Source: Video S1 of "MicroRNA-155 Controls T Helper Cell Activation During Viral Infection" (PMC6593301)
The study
The authors use mice lacking microRNA-155 (miR-155), and T cells from them, to ask what this microRNA does in CD4+ T helper cells and in antigen-presenting cells after immunization or infection with vesicular stomatitis virus.

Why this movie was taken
It is the wild-type condition; a companion movie shows miR-155-deficient T cells. Wild-type OTII CD4+ T cells (receptor specific for ovalbumin) were labelled with CMTPX (red) and transferred into CD11c-YFP mice, whose dendritic cells (DCs) are shown in green. Mice were immunized in the footpad with ovalbumin in complete Freund's adjuvant; 24 h later the popliteal lymph node was excised and imaged by multiphoton microscopy in warmed, gassed medium. Single panel, tilted 3D view; 1 grid unit = 19.54 µm. Printed clock runs from 00:00:33.881 to 00:19:13.928, with roughly 30 s between distinct frames (estimated). Thin red lines are not explained; they are probably T cell tracks from the Volocity software.

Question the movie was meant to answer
How do wild-type OTII T cells move in the lymph node, and what contacts, if any, do they make with DCs?

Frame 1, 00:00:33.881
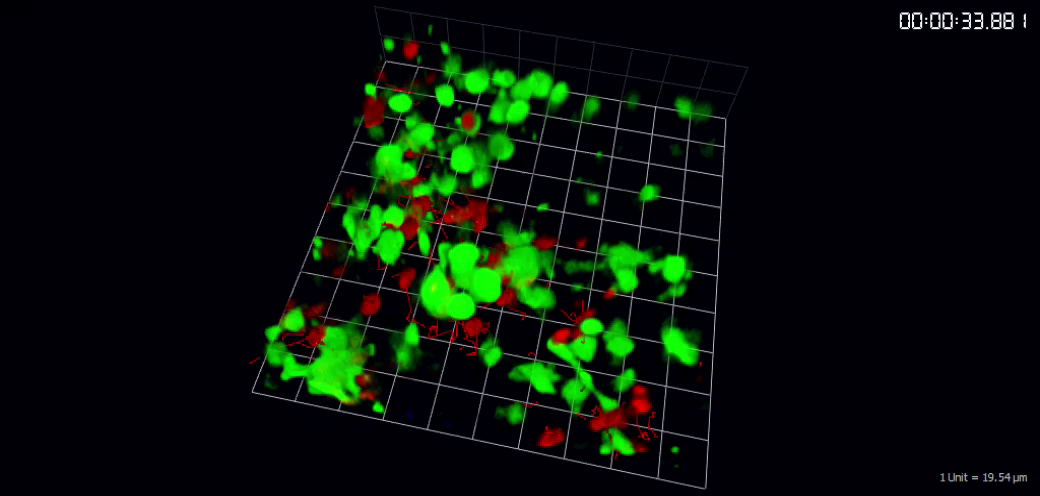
This lymph node is where CD4+ T helper cells search dendritic cells (DCs) for antigen. DCs that have taken up ovalbumin, in the node or at the footpad, display its peptide on MHC class II. OTII cells carry the matching receptor, and binding triggers calcium signalling and integrin adhesion that can stop a crawling T cell. In other lymph node imaging, naive T cells crawl at roughly 10 µm/min, then slow into contacts lasting hours during the first day of priming, before moving off to divide. At 24 h, wild-type cells could be in either of the later phases; their behaviour sets the baseline for asking whether miR-155 affects this encounter.

The T cells are already among the DCs: many CMTPX-labelled cells lie against YFP-bright DCs, in and around the central cluster and beside a DC group with elongated processes, while a few sit apart. The DCs range from rounded to branched, and YFP does not tell which present ovalbumin. If the thin lines are T cell tracks, their short, kinked paths near DCs suggest confined movement. This is consistent with antigen-driven arrest, but one tilted view cannot separate true contact from overlap in depth, so persistence over the coming minutes is the test.

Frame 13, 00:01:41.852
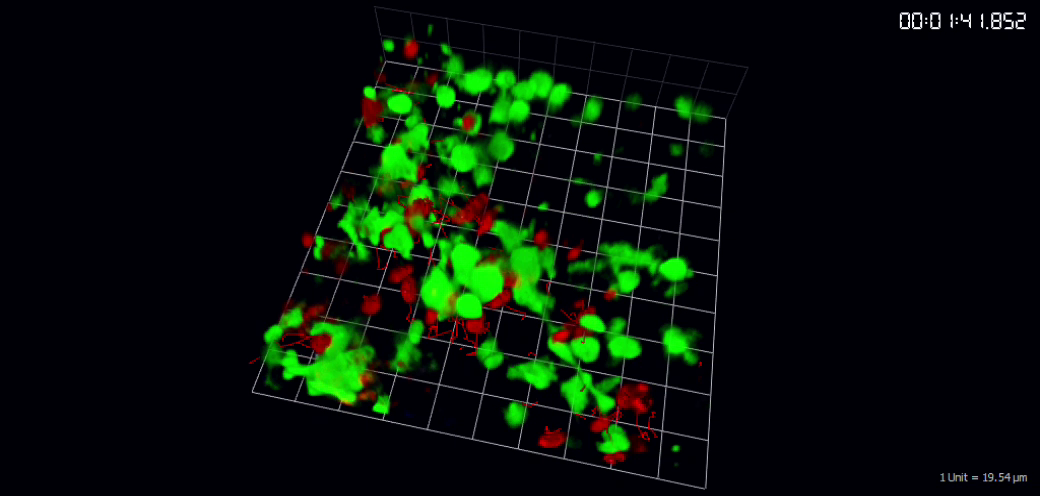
The OTII cells mostly hold their places beside DCs over these 68 s while changing shape, as expected if adhesion anchors T cells whose actin cortex stays active. T cells beneath the central DC cluster, beside the group with processes and in the lower-left DC aggregate stay within about a cell diameter of their starting positions. Arrest is not universal: one small T cell between the central and right-hand DCs shifts several micrometres, and the T cells near the lowest DC rearrange, with one now appearing on its far side. Two T cell bodies now lie left of the central cluster where one was clear, more likely a neighbour coming into view than division.

The DCs also move: a thin process bridging DC bodies is lost, and an isolated DC elongates. Such probing could help DCs meet T cells without travelling.

The thin lines were already present and have barely changed, so if they are tracks, they probably span the whole recording rather than past movement. A minute is too short to prove stable contact.

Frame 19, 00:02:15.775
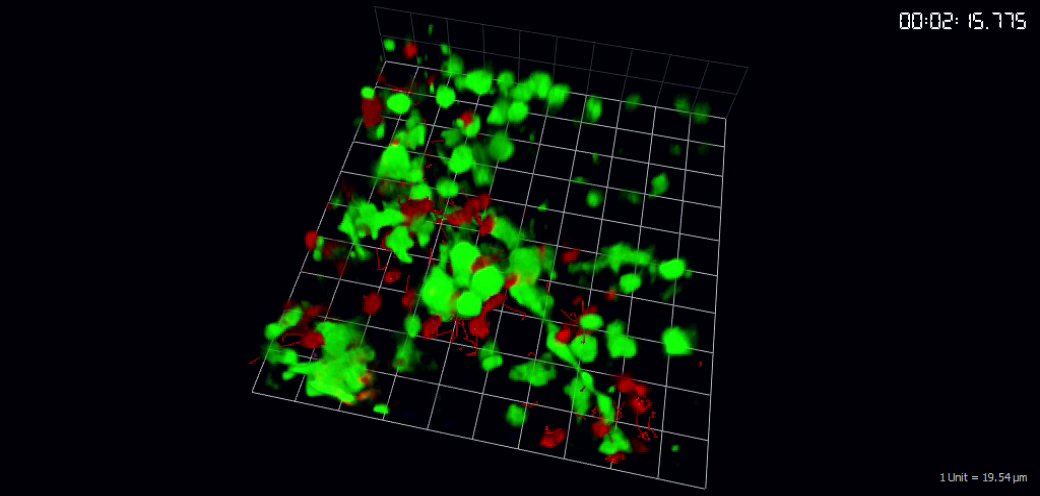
Most OTII cells stay anchored while their bodies reshape, and this interval adds evidence that DCs help build the contacts. At the upper right of the central cluster, one DC extends toward a nearly stationary T cell and now abuts it. Another DC lengthens its tapered process toward the group below. DC actin probably drives this reach, while TCR and integrin binding could restrain the T cell; the movie reports neither signal.

Within the cluster, a T cell becomes clearer between two rounded DCs, and those along its lower edge elongate or spread without leaving. The emerging cell may have moved up from behind, so this is not proof of a new contact.

Elsewhere, a T cell right of the cluster fades and shifts several micrometres toward the adjacent DC, and one on the left moves away from its neighbour, so some cells still crawl. The elongated isolated DC rounds up again, suggesting reversible probing.

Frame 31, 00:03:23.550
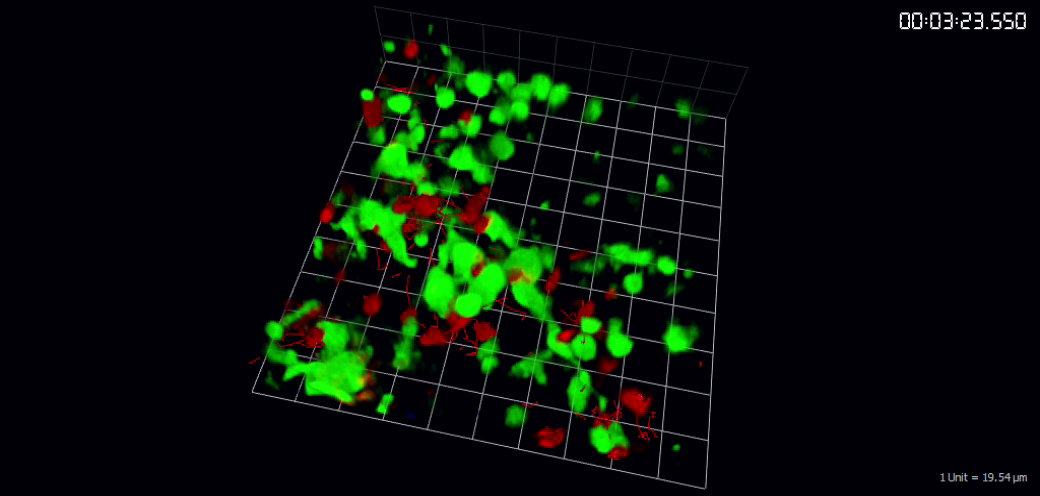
The OTII population now splits more clearly into anchored and crawling cells, as expected if only some currently receive an arresting signal. On the right flank of the central cluster, one T cell advances along a DC by roughly 15 µm in projection over 68 s, close to free-crawling speed. Another, at the left margin, covers a similar distance toward the DC group with processes, and one near the lowest DCs separates from its companions toward DCs above. These may be searching, or between short contacts.

Others hold on. The T cell between the rounded DCs stays in the cleft and narrows as one DC elongates, and the T cell at the cluster's upper right still abuts the DC that reached it, so that apposition has outlasted a minute. T cells below the cluster flatten and slip only about 5 µm, suggesting tethering rather than complete arrest.

DCs keep remodelling: in the group with processes, one forms a long diagonal extension, while the lowest DC becomes more compact.

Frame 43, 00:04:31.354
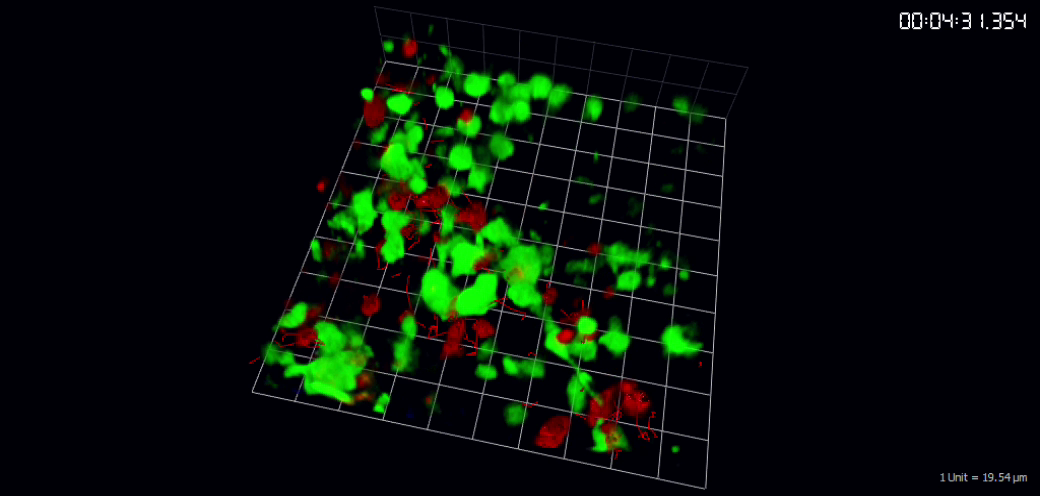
Anchored T cells appear to keep crawling machinery active, so they pivot, stretch and recoil within a small territory. Beneath the central cluster, two OTII cells converge into one elongated mass reaching away from the DCs; its upper end nears the cluster edge, but continued contact is uncertain. By the lowest DC, the T cell that had strayed upward appears to return roughly 15 µm to its companions, suggesting local wandering rather than departure. Chemokines or renewed DC contact could draw it back, though identity is uncertain in the crowd.

The right-flank crawler covers only about 8 µm and rounds up, consistent with slowing, while a left-margin cell keeps crawling along the tissue edge.

The T cell in the central cleft and one pocketed among the right-hand DCs remain in place. Where a DC had reached a T cell, the T cell becomes compact and their overlap shrinks, although they stay close. The long diagonal DC extension has broken into separate bodies, suggesting retraction or neighbours moving apart.

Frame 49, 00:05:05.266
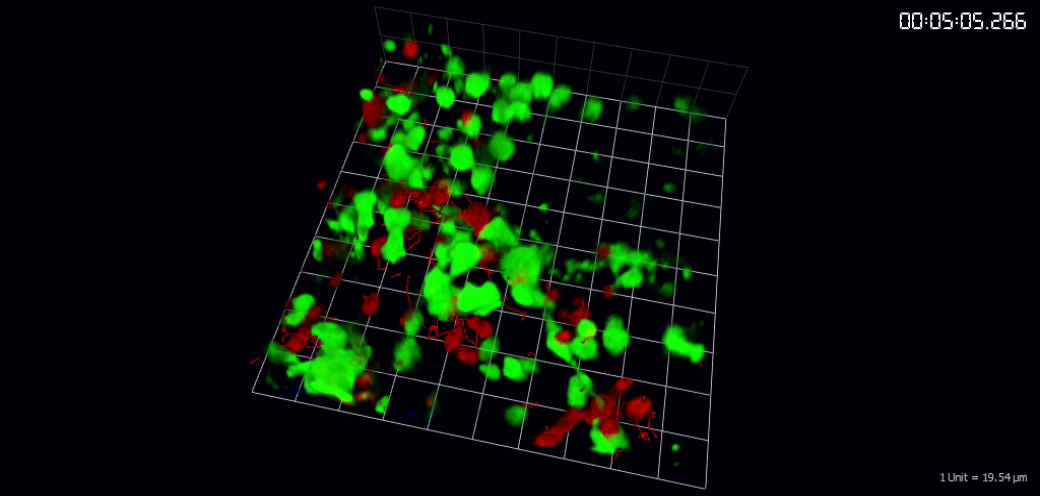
Tethered OTII cells keep breaking and remaking their arrangement around DCs without leaving, as expected if adhesion holds one part of a T cell while actin remodels the rest. Beneath the central cluster, the elongated mass separates into rounded bodies within about a cell diameter of their earlier positions, so the convergence was brief crowding or overlap. At the cluster's upper right, the T cell tapers toward the DC that had reached it and again abuts it closely, suggesting that the earlier loosening was not a lasting detachment.

The strongest motility is near the lowest DC: a rounded T cell stretches diagonally toward the neighbouring T cells. The resulting continuous band is too long to be one ordinary lymphocyte, so it probably includes several cells, perhaps with one beginning to crawl.

The T cell in the central cleft stays beside its DC as the DC below broadens and becomes notched. A T cell also becomes clearer against the DC group with processes, through either approach or a change in depth.

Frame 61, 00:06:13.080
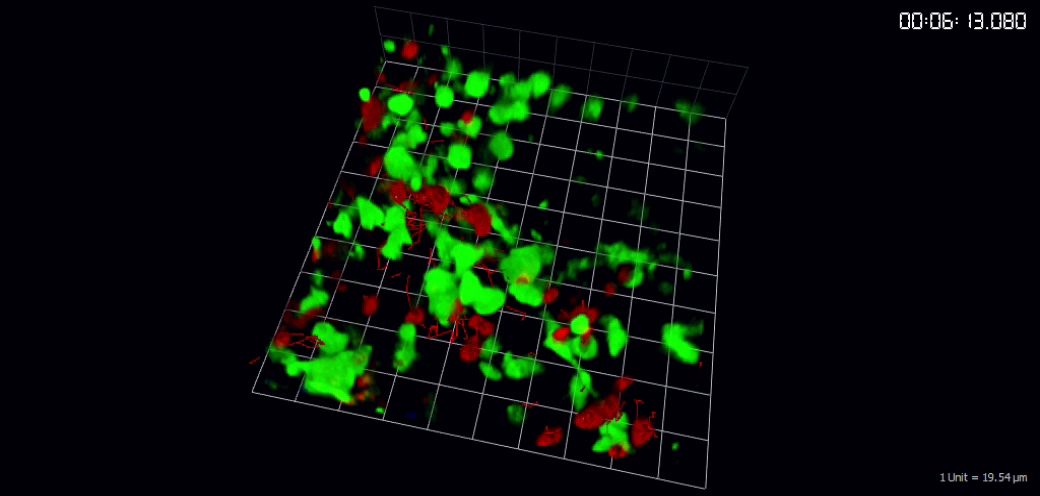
Local hold and active crawling continue side by side, with T cells and DCs both reshaping their interface. At the central cluster's upper right, the OTII cell stays against the DC that reached it while that DC thins into a strip along its flank; this apposition has now recurred or persisted for about four minutes, favouring adhesion over chance passage. The right-flank crawler has barely moved since 04:31 and sits against the lower end of the right-hand DC, so slowing has become holding. In the right-hand DC group, the pocketed T cell remains and a second emerges between two DCs, so neighbouring T cells may share antigen-presenting cells.

Other cells move. Beside the branched DCs farther right, a T cell crawls about 15 µm along one DC without stopping, near free-migration speed, and ends against a rounded DC. In the lower-left aggregate, a T cell that had abutted a rounded DC backs another 8 µm or so away from it, so such contacts can be released. The T cell in the central cleft shrinks and largely disappears, through departure or concealment behind the DCs.

Near the lowest DC, the long band splits into distinct bodies, confirming that it held several cells. A DC above briefly sends a thin process toward them and withdraws it, consistent with probing.

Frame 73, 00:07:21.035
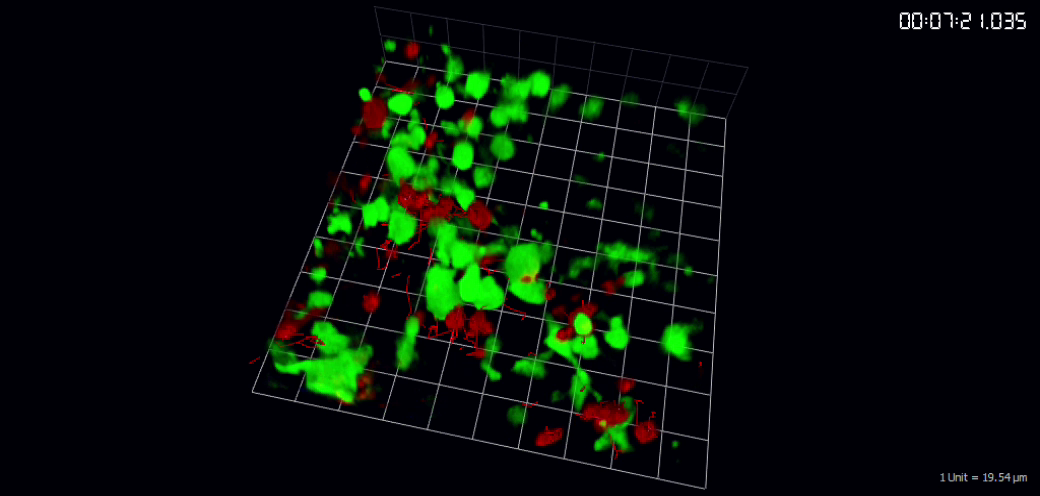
The OTII cells mostly keep their positions while the DCs around them change, so retention appears to be regional as much as tied to one DC. At the upper right of the central cluster, the T cell barely moves, yet the DC strip along its flank nearly disappears as another DC stays close above. It may have shifted contact between DCs, or the strip may have moved in depth; adhesion to that first DC alone is therefore less certain.

T cell signal becomes clear again in the gap between the central cluster and the right-hand DC, next to the old cleft, so the cleft cell was probably covered by DCs rather than lost. Beneath the cluster, a different T cell, already a sliver there while the cleft was still occupied, grows into a rounded body at the DCs' edge.

Beside the branched DCs, the fast crawler now stays against the rounded DC, shifting only about 4 µm in 68 s. TCR-triggered adhesion would stop it this abruptly, though the movie reports no signal. One T cell among the upper DCs, by contrast, squeezes sideways 10–15 µm, still crawling. The lowest DC branches up among its T cells, possibly widening its contact surface, while a DC in the group with processes rounds up.

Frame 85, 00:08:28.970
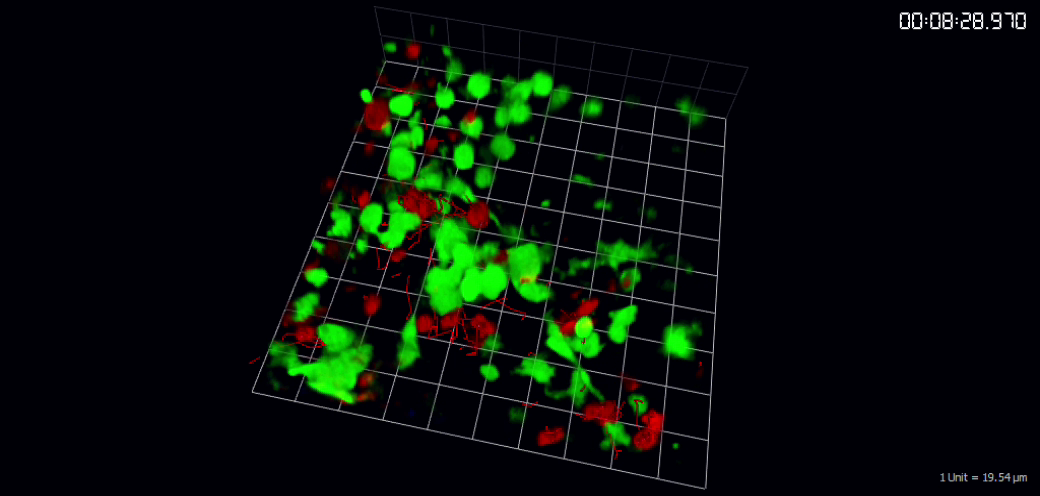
Some OTII cells hold one DC while others leave or return, so retention probably combines stable contacts with repeated local adhesion. Beside the branched DCs, the former crawler has moved only about 3 µm and now overlaps the rounded DC it reached about two minutes ago, which favours capture over passage. A second small T cell at the same DC has shifted less than 5 µm since the start. In the lower-left aggregate, the T cell that had backed away turns and moves about 8 µm toward its rounded DC again.

The T cell on the right flank is gone from the lower end of the right-hand DC after about three minutes there, through departure or concealment. Another squeezes through the gap between the central cluster and that DC, appearing larger midway and then smaller near the DC.

At the cluster's upper right, the T cell barely moves while the DC above lengthens toward it, which suggests a shift between DC partners. Near the lowest DC, a T cell joins its right-hand neighbour in an elongated mass as the DC's upward branch disappears.

One T cell left of the cluster also stays put without an obvious DC touching it, so immobility alone does not prove DC contact; a YFP-dim or unlabelled partner is possible.

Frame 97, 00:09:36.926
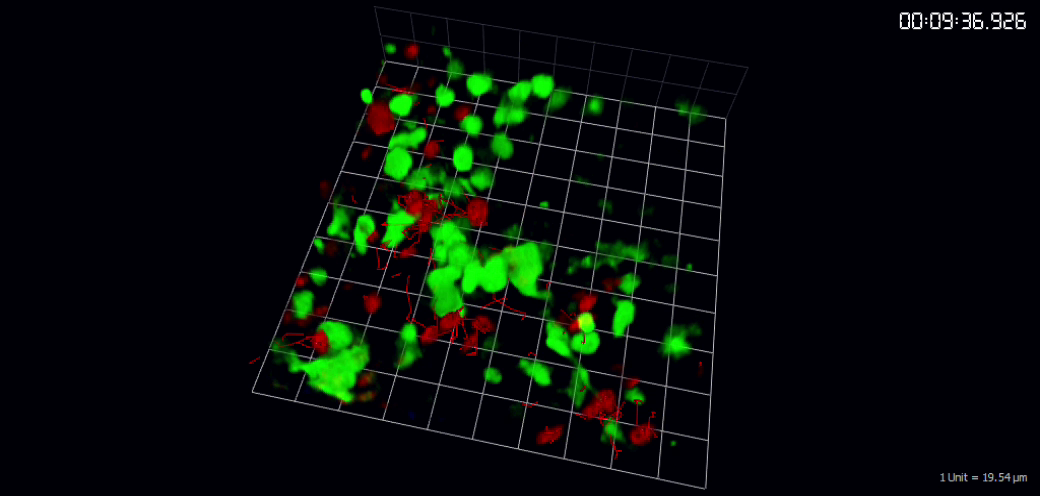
DC neighbourhoods keep changing shape around OTII cells that largely stay put, so some contacts last while others are remade. Beside the branched DCs, the former crawler slips about 4 µm back from over the rounded DC to its near edge and still abuts it, more than three minutes after arriving. That favours capture with the T cell shifting on the DC surface. In the lower-left aggregate, the T cell that had been returning moves another 8 µm or so and settles against its rounded DC, probably remaking an earlier contact; the cell's identity is likely but not certain.

The central cluster and the DC to its right close the gap between them, and the T cell squeezing through it fades from view. It was probably enclosed or covered by the DCs. Beneath the cluster, one T cell stays against the DC's lower edge while the crowd around it spreads into distinct bodies.

At the cluster's upper right, the T cell again holds its place although the DC above has lost its extension. This weakens the earlier idea that it had shifted to that partner. Near the lowest DC, the elongated T cell mass gathers upward toward the DC processes.

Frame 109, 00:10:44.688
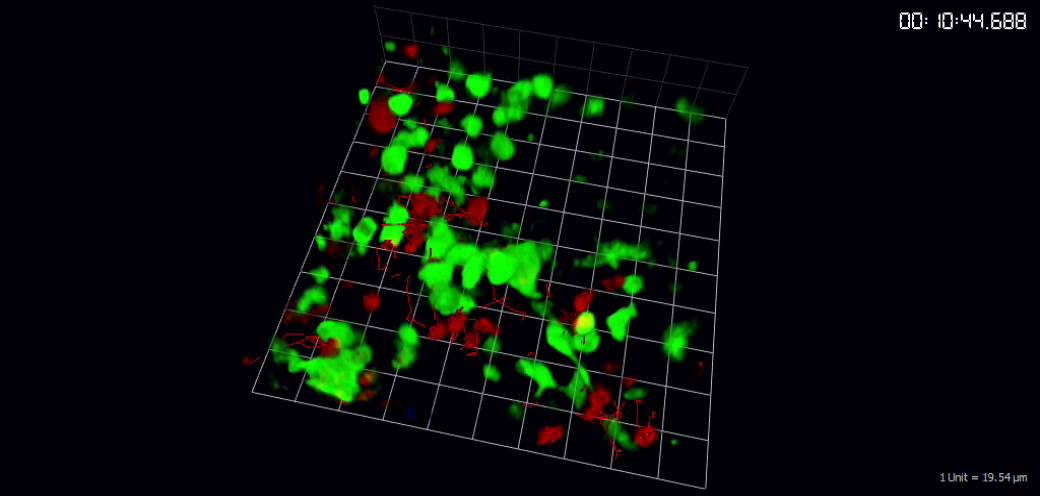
DCs in the central cluster pull their bodies apart while OTII cells beneath stay attached in projection, so local contact survives DC rearrangement. One of two rounded DCs leaves its partner for the right-hand DC, and a hole opens between the lobes. The cluster's lower end stays within about 1–2 µm of its place, and a T cell beneath still abuts it. DC–DC contacts therefore break more readily here than this T cell–DC apposition.

Among the upper DCs, a long apposition ends. One T cell had kept within about 4 µm of its place, against a small DC, from the first frame until just after 09:00; it now comes free and travels about 10 µm to a neighbouring DC. Completed or weak signalling could release it, but the movie shows neither.

The former crawler beside the branched DCs stays at the rounded DC, now for about four and a half minutes. In the lower-left aggregate, the returning T cell advances another 5 µm or so and becomes partly covered by DCs, as expected of a renewed contact. In the right-hand group, CMTPX and YFP overlap more fully over one DC. Close apposition in depth is likeliest, though DC uptake of T cell material cannot be excluded.

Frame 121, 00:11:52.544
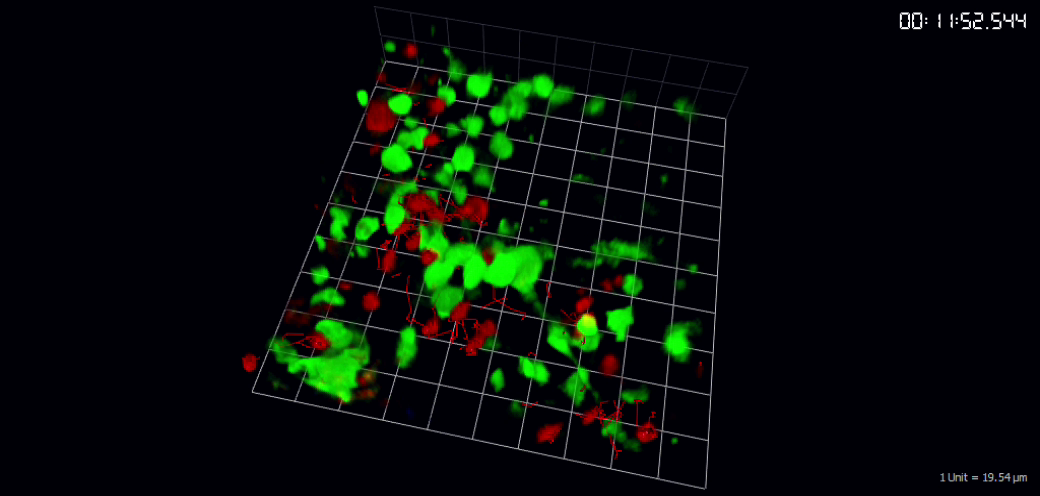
OTII cells and DCs keep adjusting a shared contact surface, so adhesion here is compatible with movement along the partner. Beneath the central cluster, the T cell that already abutted the DC's lower end creeps about 4 µm up its side as that end narrows to a taper. Both cells' shapes change, so T cell crawling and DC remodelling probably each contribute.

More T cells surface in the cluster: one emerges in a notch on its left side, another behind the rounded DCs. Either crawling or shifting DC cover could expose them. Farther left, a T cell extends about 10 µm away from its DC.

In the lower-left aggregate, the T cell shifts back about 5 µm and becomes less covered, although it still touches the DCs in projection. Beside the branched DCs, the former crawler and its neighbour still sit at the rounded DC, more than five minutes after the crawler arrived. The T cell released among the upper DCs stays near the DC it reached. Near the lowest DC, one T cell apparently leaves the crowd, crawling 15–20 µm past the DC processes at near free-migration speed. The CMTPX–YFP overlap in the right-hand group persists, favouring sustained close apposition or uptake over brief passage.

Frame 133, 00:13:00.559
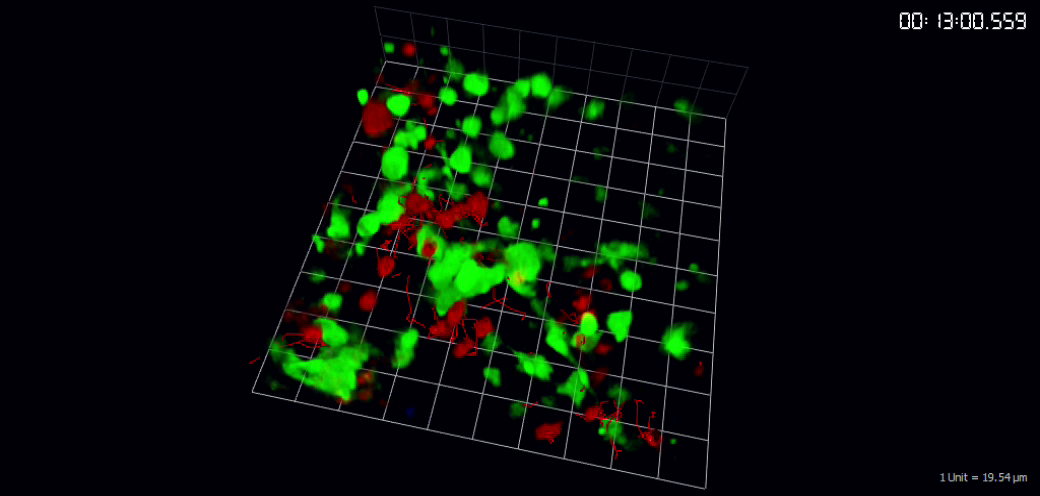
A captured OTII cell can resume crawling, so DC contacts lasting minutes are not always final. Beside the branched DCs, one of the paired T cells leaves the rounded DC and crawls roughly 15 µm away, after the pair had shared it for more than five minutes; its neighbour stays near. They are too close together to say for certain which one left.

In the central cluster, the rounded DCs first merge into a continuous curved mass. Its upper edge then draws back, deepening a notch with T cell signal behind it, while an arm below still reaches the right-hand DC. A small CMTPX–YFP overlap grows on that DC's lower flank, probably through close apposition. The T cell in the left-hand notch stays put and becomes more fully framed by its DC, while the one beneath still touches the tapering DC end. Adhesion could hold both through this remodelling.

In the right-hand DC group, overlap shrinks to a cap on the DC, with T cell signal distinct below. This makes layered apposition likelier than uptake.

The T cell that left the lowest DC crowd stretches, then becomes two dim bodies, perhaps one cell deforming or two separating. The outlying T cell beyond the lower-left aggregate disappears, probably leaving the imaged volume.

